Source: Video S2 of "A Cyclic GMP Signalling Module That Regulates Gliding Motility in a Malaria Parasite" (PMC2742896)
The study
The authors use gene disruption, genetic crosses and a kinase inhibitor in the rodent malaria parasite Plasmodium berghei to ask whether signalling through cyclic GMP plays a part in the ookinete, the normally banana-shaped motile stage that forms from the zygote in the mosquito blood meal.

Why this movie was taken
It is part of a time-lapse motility assay comparing mutant and wild type ookinetes. The parasites here carry a disrupted gene for guanylyl cyclase β (gcβ), an enzyme predicted to make cyclic GMP. Cultured ookinetes were mixed with an equal volume of Matrigel (extracellular matrix gel), sealed under a cover slip and left to set at room temperature. Single panel, differential interference contrast, 63× objective, no fluorescent marker, so grey levels show only cell relief. The elongated cell is the ookinete; the other, clustered cells are not identified. One frame about every 5 s for about 10 min; printed clock in h:min:s. Scale bar 10 µm.

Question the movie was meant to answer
What movement, if any, does a gcβ mutant ookinete make in the gel over ten minutes, and how fast?

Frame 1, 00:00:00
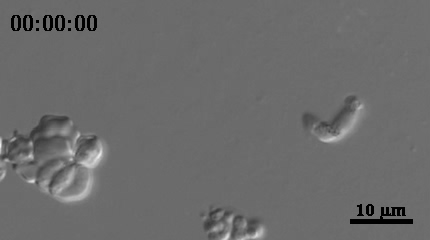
The elongated cell is a *Plasmodium berghei* ookinete, the stage that must leave the mosquito's blood meal and cross the midgut wall. It has no cilia and does not crawl by extending protrusions. From other work, ookinetes glide: micronemes at the apical end secrete adhesins such as CTRP, and actin and myosin, working between the plasma membrane and the inner membrane complex, drive the bound adhesins rearward, pushing the cell forward. Wild type ookinetes in Matrigel typically travel several micrometres per minute, often along a corkscrew path. This parasite lacks functional GCβ, so the film asks whether gliding can start and keep its speed without that predicted source of cGMP, which would normally be expected to act through the kinase PKG.

The mutant has nonetheless completed the change from round zygote to elongated ookinete, so GCβ is not strictly needed for that in this cell. It is roughly 12 µm along its curve and sharply bent, with one arm blurring out of focus, so it probably lies obliquely in the gel. Grains near the bend are probably haemozoin pigment. Nothing here identifies the leading end, and a single frame cannot show movement. The unidentified clustered cells offer reference points for detecting drift.

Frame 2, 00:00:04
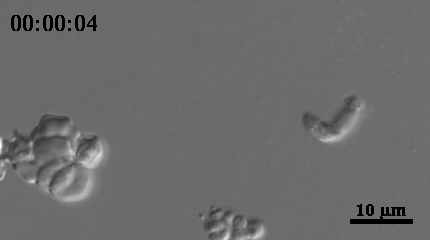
The mutant ookinete has not advanced measurably in these four seconds. Both ends and the bend hold their places relative to the neighbouring cell clusters, which also show no drift. At about 5 µm per minute, a typical rate for wild type ookinetes in other work, a parasite would cover only 0.3 to 0.4 µm in this time, a small but probably detectable step. One short interval therefore cannot separate a stalled motor from slow gliding or a pause.

The arm that was blurred now looks sharper and more continuous with the body, and the pigment grains look slightly rearranged. The clustered cells change in relief too, so a small focus shift probably explains much of this, although a slight tilt or roll of the ookinete is not excluded. Nothing yet shows whether the gliding machinery is engaged without GCβ.

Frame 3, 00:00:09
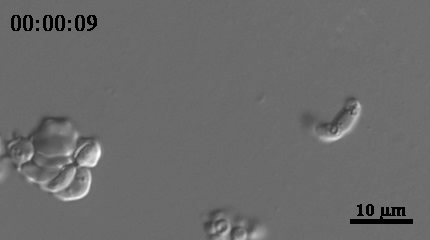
The mutant ookinete still shows no net glide. Its in-focus end, its bend and the dim tip of the other arm keep their positions to within what refocusing could shift an outline. At the typical wild type rate used earlier, about 0.7 µm of travel would have built up by now, so steady gliding at that speed looks unlikely, but nine seconds is still too short to tell a brief pause from a lasting failure to start.

The arm that sharpened earlier has blurred again while the clustered cells also change relief. This favours a change of focal plane over a tilt or roll, and supports the view that the parasite lies obliquely, with its arms at different depths in the gel. Compact granules, probably pigment-bearing, now stand out near the bend and toward the in-focus end. Their new appearance need not mean that they moved, and they do not report motor activity or cGMP.

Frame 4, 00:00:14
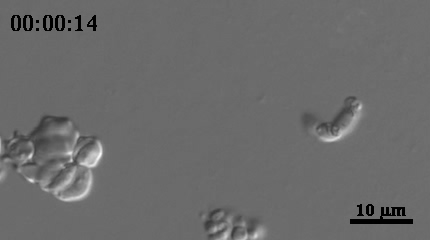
The mutant ookinete remains in place, and the lack of progress is becoming more informative. At the 5 µm per minute used earlier, it would have travelled about 1.2 µm by now. Instead, its in-focus end and bend have moved only about 0.2 µm since the last frame. The large cell cluster's edge shifts about as far in the same direction, so this is probably drift or refocusing, not gliding. Any net advance in the imaged plane is therefore well below that rate, though a pause, or movement mainly in depth, is not excluded.

The ookinete keeps its bend, with no clear flexing or turning. Rounded bodies now stand out at the in-focus end and beside the bend. They may be pigment-bearing vacuoles or crystalloids, organelles found in ookinetes in other work. Boundaries within the clustered cells are also redrawn, so a new focal plane explains this better than organelle movement.

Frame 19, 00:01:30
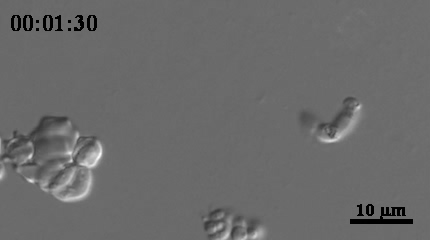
The mutant ookinete does not glide at anything near a normal rate, but its far arm may be starting to creep. Over these 76 seconds, a parasite moving at 5 µm per minute would have covered about 6 µm, half this cell's length. Instead, the far arm's blurred tip edges outward by about 0.4 µm, gradually and without turning back, while the clustered cells hold still to within about 0.1 µm. The in-focus end and the bend change by less than 0.2 µm, and the bend keeps its orientation, so there is no corkscrew swing.

So small a shift, in one arm only, could be very slow sliding, tilting, or the settling of a soft gel. Losing GCβ could impair microneme secretion or motor activation through low cGMP and PKG, but poor adhesion would also slow the cell. The grains near the bend change from rounded bodies to a compact dark cluster, which may reflect refocusing or internal movement.

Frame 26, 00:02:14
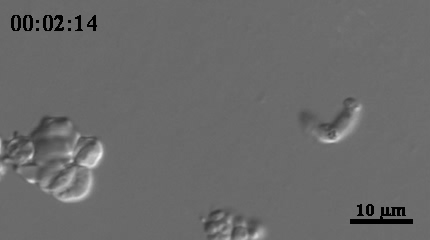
The mutant ookinete is still far slower than a normal glide, but its far arm keeps edging outward. At 5 µm per minute it would have covered nearly 4 µm in this interval and about 11 µm since the start, almost its own length. The far arm's tip instead gains only a little over 0.1 µm, bringing its total to about 0.5 µm in just over two minutes, or roughly 0.25 µm per minute. The clustered cells show no comparable drift in that direction. The in-focus end and bend stay within about 0.2 µm of their last places, and the cell neither flexes nor rotates, so sliding of the whole body is not yet shown.

The dark grains near the bend keep changing arrangement while the cell outline looks much the same. Haemozoin crystals may be jostling inside a fluid vacuole, although refocusing is not excluded. Such jostling could be Brownian, so it would not show that the motor is active.

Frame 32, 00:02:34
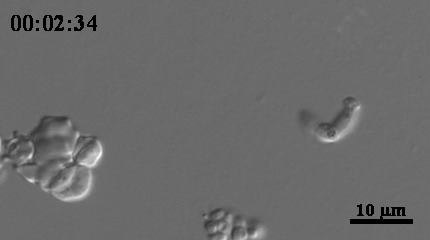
The mutant ookinete makes no run in these 20 seconds, in which 5 µm per minute would have carried it about 1.7 µm. Its far arm's tip moves outward by only about 0.1 µm, close to the smallest shift that can be trusted, but in the same direction as before, for a total of about 0.6 µm. The bend shifts by no more than about 0.2 µm, and the edge of the large cell cluster wobbles too, so that part is probably shared drift. The cell keeps its curvature and orientation and shows no corkscrew turn or flexing.

The dark grains near the bend change only subtly, while relief inside the clustered cells also changes slightly, so small focus changes are sufficient. The behaviour so far fits gliding that is nearly blocked without GCβ. Whether the slow creep of the far arm is weak motor output or passive movement in the gel cannot be told while the rest of the body looks still.

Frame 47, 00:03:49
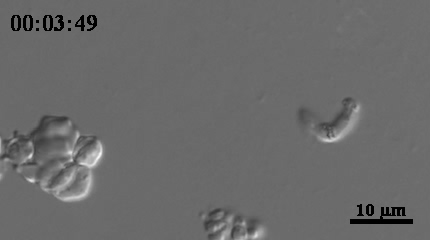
The mutant ookinete is probably sliding very slowly along its own curve. In these 75 seconds its far arm's tip moves outward by about 0.3 µm, the pigment near the bend shifts toward the far arm by about 0.2 µm, and granules in the opposite arm shift toward the bend by a similar amount. The clustered cells do not share the movement. The tip's total is now nearly 1 µm, about 0.25 µm per minute, where 5 µm per minute would have given 6 µm in this interval alone. Each of these shifts is small, but tip and contents moving the same way along the body fit sliding better than a change of focus.

The bend itself stays where it was and keeps its orientation, so the cell makes no corkscrew turn. In other work, subpellicular microtubules and the inner membrane complex hold an ookinete's shape, so the steady curve needs no active motor. The pigment also looks finer and more scattered, which refocusing or jostling in a vacuole could explain.

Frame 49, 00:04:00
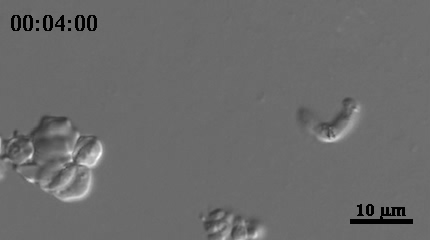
The mutant ookinete shows almost no displacement in these 11 seconds, in which gliding at 5 µm per minute would have carried it about 0.9 µm. At the slow creep seen so far, only about 0.05 µm would be expected, so this short interval cannot tell a pause from continued movement. Over the full four minutes the far arm's tip has advanced about 1 µm, where 5 µm per minute would have given about 20 µm, more than one and a half body lengths. Very slow movement without any run now describes the cell better than a complete stall. A single cell cannot show that loss of GCβ is the cause.

The dark grains near the bend regroup from scattered specks into a more compact, streak-like cluster while the cell outline barely changes. Haemozoin jostling in a vacuole is possible, but the in-focus end also looks smoother and relief inside one clustered cell shifts, so slight refocusing remains sufficient. Neither reading indicates motor activity.

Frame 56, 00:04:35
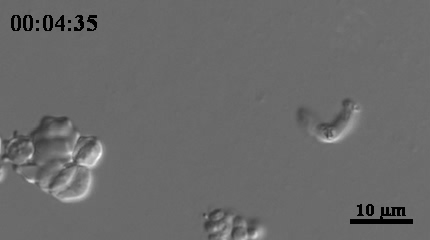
The mutant ookinete continues its slow slide, at a small fraction of a normal glide. In these 35 seconds its far arm's tip moves outward by nearly 0.2 µm, and the pigment near the bend and granules in the opposite arm shift about as far along the body in the same direction. Gliding at 5 µm per minute would have carried the cell nearly 3 µm, and about 23 µm since the start, where the tip has gained little more than 1 µm. The bend stays in place, and there is no run and return.

This looks like a motor, or an adhesive grip, that works only weakly without GCβ, although slow passive movement through the gel is not excluded. The pigment also goes from a streak-like cluster to a more compact, rounded one. Relief in the small cell cluster sharpens too, so refocusing can explain that change of form; haemozoin jostling inside a vacuole remains possible.

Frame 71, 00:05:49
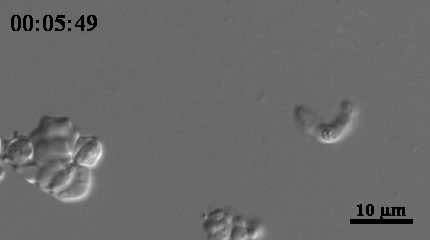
The mutant ookinete slides more clearly along its own curve. In these 74 seconds its far arm's tip advances by about 0.45 µm, and the pigment and the granules of the opposite arm move about 0.5 to 0.6 µm the same way, while the bend and the clustered cells stay in place to within about 0.1 µm. The cell appears to pass through a bend that is fixed in the gel. Its speed is still only about 0.4 µm per minute; at 5 µm per minute it would have covered about 6 µm.

The far arm is now more sharply outlined, while the opposite end has softened and begun to draw in. The arms probably lie at different depths, so sliding would bring one up into focus and carry the other out of it. Passive tilting about the bend would produce the same exchange of sharpness, but it would not by itself carry the pigment at the bend along the body. The movement therefore probably reflects weak gliding without GCβ, although nothing here measures the motor.

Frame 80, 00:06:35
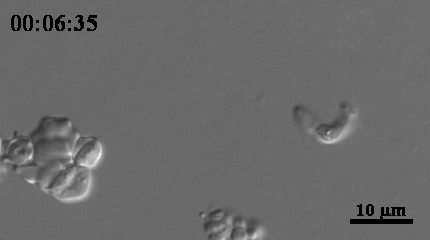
The mutant ookinete keeps sliding slowly, far arm leading. In these 46 seconds its far arm's tip advances about 0.2 µm and the pigment and opposite arm's granules move about 0.3 to 0.4 µm the same way, with the bend nearly fixed and the clustered cells still. Gliding at 5 µm per minute would have carried it nearly 4 µm, and about 33 µm since the start; the tip has gained about 1.8 µm.

In other work, PKG in ookinetes sustains phosphoinositide production and the high cytosolic calcium that gliding needs [PMC3942320], and *gcβ* mutants have a severe gliding defect although they look normal [PMC3484397]. Too little cGMP without GCβ could therefore leave an assembled motor only weakly switched on, perhaps through poor microneme secretion. The film measures none of these steps. A steady, one-directional slide makes a dead cell less likely, but does not exclude passive movement. The pigment also looks more compact beside a rounded body, while relief in the clustered cells changes, so that change of form may be refocusing.

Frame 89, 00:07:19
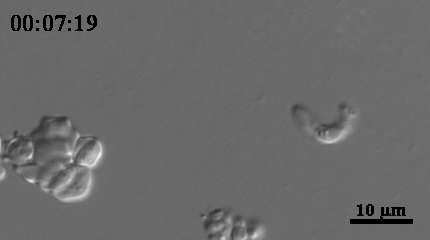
The mutant ookinete continues to slide along its curve at about 0.35 µm per minute. In these 44 seconds its far arm's tip moves outward by nearly 0.3 µm, the pigment moves toward the far arm by about 0.2 µm, and granules in the opposite arm move toward the bend by about 0.3 to 0.4 µm. At 5 µm per minute it would have advanced nearly 4 µm, and about 37 µm since the start, roughly three body lengths; its tip has gained about 2 µm. The bend stays in place and the movement never reverses.

This steady direction fits slow gliding better than rocking in the gel, which should go back and forth. The pigment near the bend also goes from a compact, rounded group to short, streak-like grains. Its form can change with refocusing or as haemozoin crystals tumble in a vacuole, but its slow travel along the body follows the rest of the cell. Weak motor output without GCβ and weak adhesion would look the same here.

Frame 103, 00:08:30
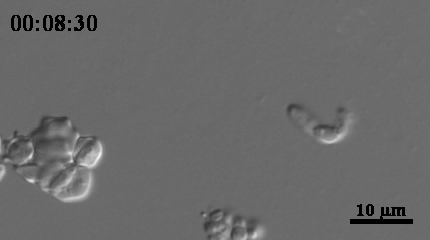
The mutant ookinete slides faster than before, though still slowly. Over 71 seconds its far arm advances by about 0.65 µm, while the opposite arm draws in by a similar amount and the pigment moves about 0.7 µm toward the far arm. The bend stays nearly in place, and the clustered cells do not share the movement. The shift builds gradually and continues the creep that has run in the same direction since early in the film, with the tip now about 2.7 µm from its starting place.

A curved cell sliding along its own arc, far arm leading, would look like this. The rate is about 0.55 µm per minute, roughly a ninth of the 5 µm per minute benchmark, and suggests weak residual gliding without GCβ. The far arm sharpens as the other fades, which passive tilting could also produce, but tilting about the bend would leave the pigment there in place. The pigment region becomes a smoother oval, which fits a slight roll or refocusing.

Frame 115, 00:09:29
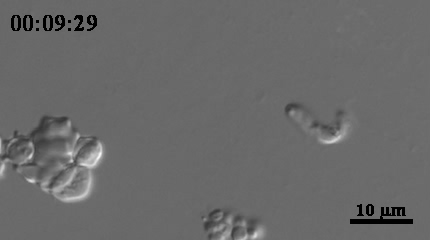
The mutant ookinete goes on sliding, without speeding up into a run. Over these 59 seconds its far arm advances by about 0.4 µm, and the pigment and the granules of the shortening opposite arm move about 0.5 to 0.6 µm along the body in the same direction. Gliding at 5 µm per minute would have carried the cell nearly 5 µm. The bend holds its place in the gel.

The pigment changes from a smooth oval to separate grains. One dark grain now lies in the base of the far arm, and a group lies on the other side of the bend. They probably belong to two sets of granules, one that has passed the bend and one brought up to it from the opposite arm, as expected if the body is moving through a fixed curve. Refocusing may change how sharp they look. After nine and a half minutes this fits a motor that is only weakly active without GCβ; poor adhesion, or slow passive movement, remains possible in this one cell.

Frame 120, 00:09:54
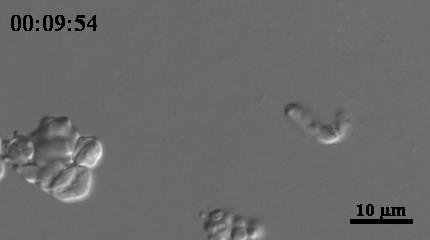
The mutant ookinete ends the film still sliding very slowly, without having made a run. In these last 25 seconds, 5 µm per minute would have carried it about 2 µm; its far arm's tip shifts outward by about 0.1 µm and the granules along its body by about 0.2 µm, while the bend holds its place.

Over the whole ten minutes, the same rate would have given nearly 50 µm, about four body lengths. This cell's far arm has advanced about 3 µm, with the pigment and the granules of the opposite arm moving 3 to 4 µm the same way, an average of 0.3 to 0.4 µm per minute. It has built an ookinete's elongated form but travels only about a quarter of its own length, as expected if GCβ-made cGMP is needed to switch the motor fully on. The slide is probably weak gliding, but passive movement is not excluded. Attributing the slowness to GCβ loss needs many mutant cells, moving wild type controls and a marker of viability.

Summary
An ookinete normally glides by secreting adhesins at its apical end and driving them rearward with actin and myosin beneath its surface; cGMP acting through PKG helps switch this on [PMC3942320]. This *gcβ* mutant has built the elongated, bent form but makes no run and no corkscrew turn. It instead slides very slowly along its own curve.

Between 00:00:14 and 00:09:54 the far arm's tip moves outward by about 3 µm, the opposite tip draws in, and the pigment and the opposite arm's granules travel 3 to 4 µm along the body in the same direction. The bend shifts by only about 0.3 µm, and the clustered cells by about 0.1 µm or less. The tip has gained about 0.4 µm by 01:30, 1 µm by 04:00, 1.8 µm by 06:35 and 2.7 µm by 08:30, without reversing. The far arm also lengthens and sharpens while the other shortens and blurs.

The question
The mutant ookinete makes a slow, directional slide of 3 to 4 µm in ten minutes, or 0.3 to 0.4 µm per minute on average. That is about 6 to 8% of the 5 µm per minute used as a benchmark. In the companion wild type movie, the ookinete's leading end is displaced about 36 µm in the first 6 min 10 s, nearly 6 µm per minute, and the cell repeatedly turns and passes in and out of focus. Other work gives 5 to 10 µm per minute, on a helical path [PMC4286792].

The movie therefore clearly excludes gliding near the normal rate in the imaged plane, but the cell is not motionless. The slide is probably weak gliding, although the film does not measure the motor, and travel in depth is poorly recorded. One cell of each kind cannot show that GCβ loss causes the slowness, but severely reduced gliding in *gcβ* mutants is reported elsewhere [PMC3484397].

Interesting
First, the bend stays in place while the body passes through it. The cell may be threading through a fixed curve in the gel, with motor and adhesion still working weakly without GCβ. I am confident in the slide, less so in its cause. Embedded beads and a surface label would test it; actin inhibition should stop only active sliding.

Second, the pigment near the bend moves toward the far arm, and granules from the opposite arm come up to the bend, so most grains seem to stay there although they are partly different ones. Simple tilting about the bend would not carry contents along the body, so this favours sliding. Confidence is moderate, because the grains also regroup and change with focus; tracking pigment and a nuclear marker in three dimensions would test it.

Third, the far tip moves faster after 06:35 (about 0.4 µm per minute) than before 04:00 (about 0.25). Motility may be rising, or the arm may be turning into the imaged plane so that less of its movement is hidden. Confidence is low; longer films of many mutant and wild type cells, with a viability dye, would help.

